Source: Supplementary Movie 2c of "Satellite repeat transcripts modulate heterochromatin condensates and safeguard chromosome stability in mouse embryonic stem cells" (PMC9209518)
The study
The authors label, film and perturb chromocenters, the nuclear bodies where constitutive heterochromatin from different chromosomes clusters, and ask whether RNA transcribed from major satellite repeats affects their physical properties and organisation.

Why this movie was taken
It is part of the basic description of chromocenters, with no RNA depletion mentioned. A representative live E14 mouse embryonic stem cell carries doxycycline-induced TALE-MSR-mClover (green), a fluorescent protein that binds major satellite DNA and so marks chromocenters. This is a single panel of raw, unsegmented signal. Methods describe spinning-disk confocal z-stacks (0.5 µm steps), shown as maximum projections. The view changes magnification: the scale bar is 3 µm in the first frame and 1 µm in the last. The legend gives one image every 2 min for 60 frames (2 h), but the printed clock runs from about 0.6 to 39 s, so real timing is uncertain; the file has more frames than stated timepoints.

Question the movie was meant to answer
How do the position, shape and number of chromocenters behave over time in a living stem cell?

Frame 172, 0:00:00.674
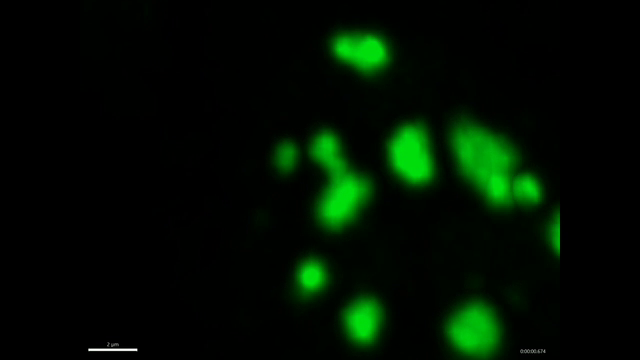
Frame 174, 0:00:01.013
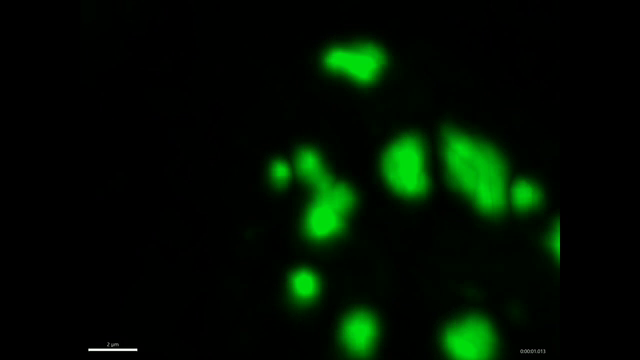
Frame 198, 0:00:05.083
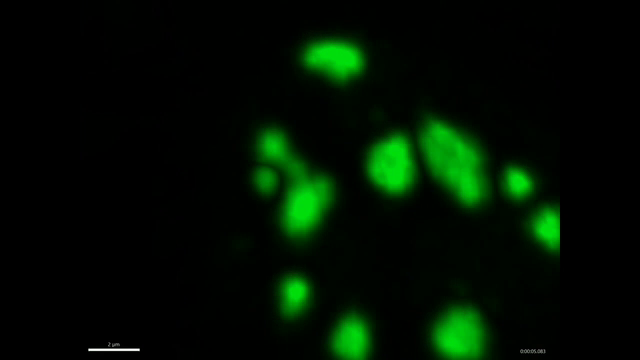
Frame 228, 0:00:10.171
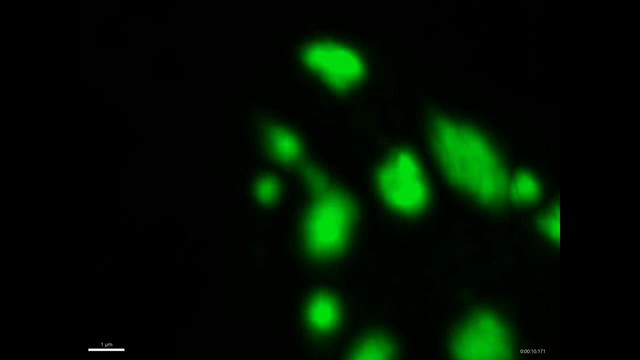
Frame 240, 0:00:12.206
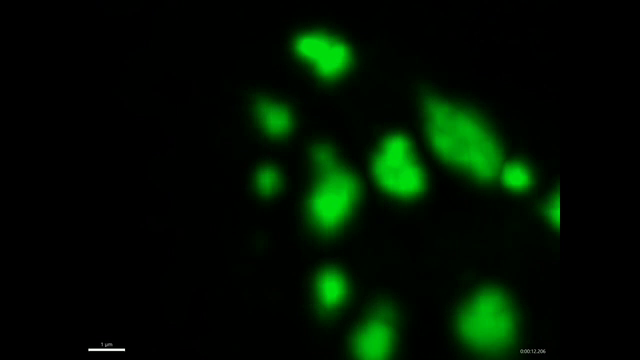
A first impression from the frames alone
A satellite bridge lengthens and dims over many images, then parts at one end. Seen: once time runs, the two lobes move apart, the neck grows longer and fainter, and a gap opens next to the upper lobe at about clock 11 s. The neck remnant stays with the lower lobe. The rest of the nucleus spreads much less, so enlargement of the view does not explain it. Inference: the lobes are pulled by different chromosomes until the link fails. A liquid neck would normally thin by capillarity and retract quickly into both lobes; here it parts off-centre and leaves a long stub. The off-centre break suggests the junction with the upper lobe is the weak point, perhaps the boundary between arrays from two chromosomes. Tilt in depth or a thread below detection remain alternatives.

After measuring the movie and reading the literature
A chromocenter's thin neck stretches, then breaks off-centre
In one living mouse stem cell, two joined blobs of satellite DNA moved about 1.1 µm further apart, their link dimmed over about ten images and broke nearer the smaller blob, and the stub left on the larger blob shortened; this is one event, and what pulled the blobs apart or set the breaking point is untested.

First, what cannot be tested here: force, chromosome identity and any DNA thread below detection. This is one event in one cell, not seen again in four further movies sampled by eye, which are at most three recordings.

A chromocenter is a cluster of satellite DNA from several chromosomes. In this nucleus one is dumbbell-shaped, and it comes apart. The first 172 frames turn and zoom one frozen volume; real time begins near frame 174, with a new image about every six frames.

Corrected for zoom, the lobes go from 1.6 to 2.5 µm apart by the last joined image and to 2.8 µm soon after, with small reversals on the way. Control pairs without the upper lobe change by factors of 0.73 to 1.10. The link fades from about three quarters of the upper lobe's brightness to less than a third over ten images, with two small rises, then almost vanishes within one or two. Its width is too near the blur to prove thinning. The gap opens nearer the upper lobe. The authors' surface rendering of the same cell parts at the same image and place.

The main worry was tilt in a projection. The opening rotation answers it: the dumbbell's full 3D length at the start was about 1.6 µm, so a later projected 2.8 µm must be true separation.

The cause is inferred. Aligned to five other chromocenters, the upper lobe moved about 1.1 µm by the last joined image and the lower lobe 0.3 µm, which is within scatter. The upper lobe is also somewhat pointed on its far side, but most clearly after the break, and weakly. Together these lean towards a pull by surrounding chromatin. No recoil stands out, though sampling is coarse.

The first reader's argument against a liquid does not hold. The stub does shorten, by 0.2-0.5 µm depending on the image taken as the start, leaving a blunt taper. Slow retraction is expected in nucleoplasm: published nucleolar values imply about one nanometre per second. Off-centre breaks are common in unequal or pulled liquid threads. A chromosome boundary as the weak point remains a guess.

The paper already reports splitting, re-made its movies to show it after a reviewer doubted it, and counts such events. Neck-based viscosity was requested and not done. What is added is a 3D check and a rough neck history for one case. The interval is probably 30 s (inference). More splits from raw stacks would show whether off-centre breaking is a rule.

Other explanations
1. Tilt or depth: excluded as the main cause by the rotation test; about 3% left.
2. Enlargement of view: 10% zoom, controls do not spread; under 1%.
3. Two touching chromocenters blurred together with no material neck: for, width is near blur and the early neck is short; against, a ridge persists about ten images while lobe distance grows over 50%, and the authors' 3D surface stays continuous to image 10. About 10%.
4. An undetected thread after the break: signal falls to 0.03-0.06 of the lobe, but thin DNA is not excluded; not testable, about 50%.
5. Ordinary viscous liquid: not excluded. The first reader's two arguments against it fail. The stub does shorten by 0.2-0.5 µm in about four images, and with the nucleolus values in PMC6879204 (surface tension 1e-6 N/m, viscosity 1e3 Pa s) capillary speed is about 1 nm/s, so retraction should take minutes (inference). Unequal or pulled liquid threads also commonly pinch near an end (established knowledge). Liquid and soft polymer both survive.
6. Weak junction between arrays of two chromosomes: one event, no chromosome identity; about 20%.

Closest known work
Nearest: PMC9209518 (source, opened): same event class and this very cell; it shows and counts cleavage. Left as new: only a 3D check and a rough neck history for one event.
PMC6879204 (opened in passages): neck between coalescing human nucleoli, low surface tension, viscous nucleoplasm, neck speeds like active chromatin motion. Differs: nucleoli, fusion not splitting.
PMC7163299 (opened in passages): mouse chromocenters resemble collapsed polymer globules. Differs: fibroblasts, no splitting necks in the passages read.
PMC8613291 (not opened): simulated chromatin network slows nucleolar coalescence.
PMC8233041 (not opened): HP1alpha as a chromatin crosslinker in nuclear mechanics.
My searches returned no chromocenter-neck measurement during splitting; they cover titles and abstracts of open papers only.

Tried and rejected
First two placements of the lobes in rotation frames were wrong (an earlier mis-mapped panel scale, fit rms about 8); redone with checked overlays (rms 0.024-0.033 for periods 160-190 frames). Integrated neck brightness was not used (renderer clips near 220); neck width was not used as evidence (near blur). Sideways upper-lobe extent at images 2-4 is contaminated by the neighbouring spot. Recoil was looked for and not seen, but sampling is coarse. My earlier figure of 0.5 µm stub retraction was narrowed to 0.2-0.5 µm because the tip at images 7-9 was already 1.30-1.54 µm. Not run: the same neck measurement on other movies; raw stacks are unavailable.

